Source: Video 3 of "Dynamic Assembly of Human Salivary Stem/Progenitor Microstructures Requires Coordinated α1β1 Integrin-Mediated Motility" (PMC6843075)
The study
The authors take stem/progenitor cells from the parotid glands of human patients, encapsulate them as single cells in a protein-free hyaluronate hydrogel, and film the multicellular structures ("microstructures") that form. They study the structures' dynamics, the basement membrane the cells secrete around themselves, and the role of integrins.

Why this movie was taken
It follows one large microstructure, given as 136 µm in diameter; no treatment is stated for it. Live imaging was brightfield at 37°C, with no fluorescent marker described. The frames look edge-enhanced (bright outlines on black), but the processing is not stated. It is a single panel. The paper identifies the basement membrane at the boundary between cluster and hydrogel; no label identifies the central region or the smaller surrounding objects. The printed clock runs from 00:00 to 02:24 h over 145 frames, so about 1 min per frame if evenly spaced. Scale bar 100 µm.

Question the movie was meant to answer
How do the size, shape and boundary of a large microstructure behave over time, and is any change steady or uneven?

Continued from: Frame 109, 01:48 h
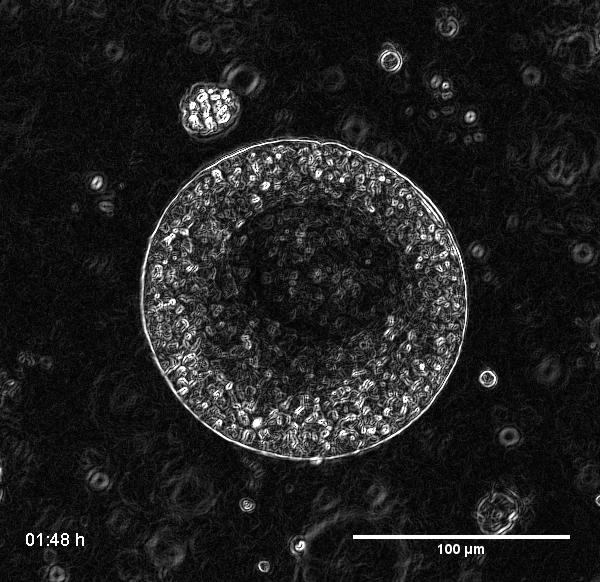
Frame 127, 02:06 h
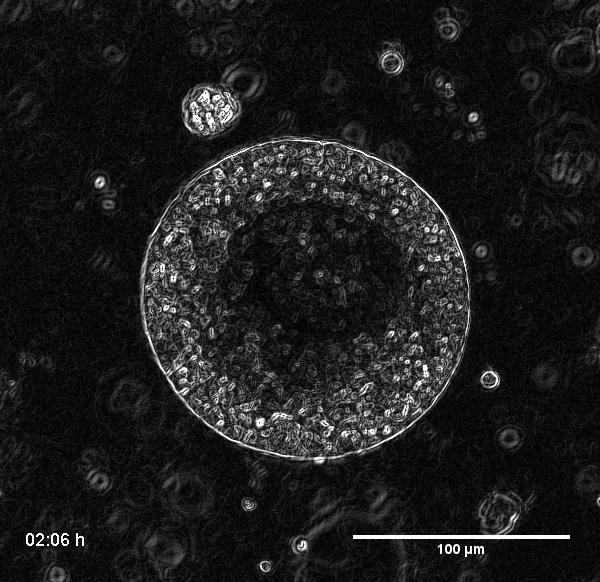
The structure stays on its plateau, or creeps outward very slightly. The basement membrane-bearing boundary spans about 149 µm, up by well under 1% over 18 minutes with no step, close to measuring error. The small gain is along its long axis, which now reaches about 151 µm against 145 µm across, so it is a little more oval than before. Nearby cells mainly follow the common drift, and unlike the burst this gives no clear sign of pushing on the gel. An hour after that burst, water gain and loss are probably still nearly matched, and no folding has returned.

The nick at the pole nearest the small cluster persists without clear deepening. A faint line beneath it is traceable again in the later minutes, so I dismissed it too readily; a cell–cell border or a small crease remains possible.

The central region stays oval and about 75 µm long, with wall granules outlining it more clearly toward the small cluster, perhaps through focus. A small body near its middle moves only with the drift, where free diffusion in watery fluid would carry it some 30 µm. That again favours anchorage or viscous surroundings.

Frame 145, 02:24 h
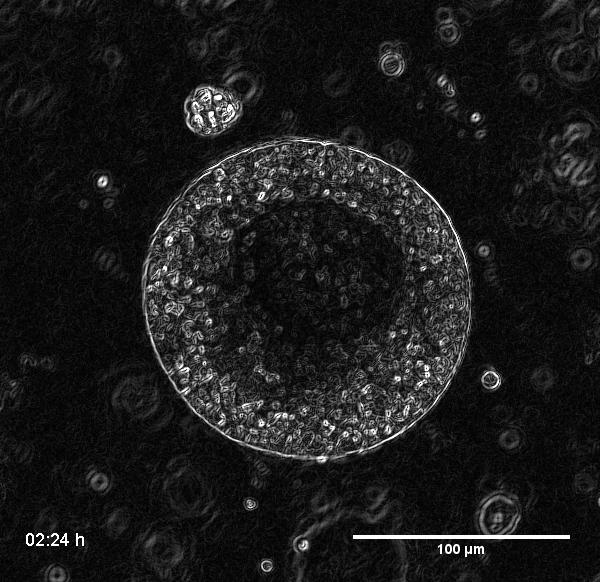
The structure stays on its plateau to the end of the movie. Its basement membrane-bearing boundary spans about 148–149 µm, unchanged within error once common drift is removed, slightly oval, and no fold has returned. The nick at the pole nearest the small cluster persists without clear deepening, and the line beneath it is again unclear.

The central region keeps its place and size, and its sharper margin probably comes from focus, since cells in the gel also refocus. The small body near its middle dims but stays put, still favouring anchorage or viscous surroundings. The small cluster looks more lobed, through sharper focus or perhaps cell tension.

Overall, size change was uneven: nearly an hour of slow narrowing, swelling by a third in volume within some eight minutes, a slight relaxation, then more than an hour of near-constant size. Slow fluid loss or rising contractility followed by rapid refilling fits, but tension and ion transport remain unseparated, and part of the slow narrowing may be optical. Contraction never resumed, so one event cannot be called a cycle.

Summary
Human parotid stem/progenitor cells hold together a large multicellular structure inside a gel without adhesive protein, enclosed by the basement membrane they secrete. Its size depends on water content, cell tension and the resistance of membrane and gel. The rim spanned about 145 µm at first, while dents, a corner and a peak came and went, probably through fluctuating actomyosin tension or slack membrane. From about 00:06 it narrowed slowly and smoothly to about 136.5 µm at 00:59, and a cleft folded into the wall beside the small cluster. Between 00:59 and 01:07 it swelled to about 150 µm, roughly a third more volume if spherical, pushing nearby cells outward and nearly erasing the cleft. Water must probably have entered, driven by ion transport, relaxing contractility or both. It eased to 148 µm within ten minutes and stayed at 148–149 µm to 02:24, smooth and only slightly oval, with gain and loss apparently balanced.

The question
The movie answers the descriptive question clearly: change is uneven in rate and direction. The outline narrowed about 6% over nearly an hour, widened about 10% within eight minutes, then changed by little more than 1% for over an hour. The authors' caption gives a 33.4% expansion over 1.3 h; nearly all of it happens in those eight minutes. The swelling is secure, because neighbours about 90 µm from the centre moved out 4 µm, as a gel pushed by a swelling sphere should. The slow narrowing is less so: wall detail converged, but the same neighbours barely moved inward and focus was drifting. The boundary was dented before the swelling and smooth afterwards, although it had already been getting smoother during the narrowing. Net growth is 2–3% from the first frames, but could be larger if blur inflated the early outline. One optical plane cannot measure volume, and nothing reports tension, ion transport or integrin activity.

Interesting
First, the structure shrinks slowly and swells fast. Regenerating Hydra spheroids do the opposite, inflating until the tissue ruptures and deflates (PMC8664257), so simple rupture fits poorly. In a companion movie, two other structures also swell abruptly and lose their dents: one near 01:03 by the clock, almost the same time as here, the other near 02:08. The shared time could mean an outside trigger if the films were recorded together, which is not stated; the later event shows that structures can also swell separately. Volumetric imaging with myosin, chloride-channel or aquaporin inhibitors, and medium osmolarity and temperature logged, would test this.

Second, the cleft formed minutes before swelling began, and a nick persisted at that pole until the end. It may be a weak point in the basement membrane, a cell border, or passive buckling; a causal link is a guess. Live laminin and myosin reporters, or local laser ablation, could distinguish these.

Third, the central region appeared to widen from 50 to about 75 µm, partly before the burst, while small bodies inside it stayed put for many minutes. Even as a lumen it would explain well under half of the volume gained, so wall cells or the spaces between them probably swelled too. Confidence is low because focus shifted. Confocal sections, apical and mucin markers, and particle tracking would test it.

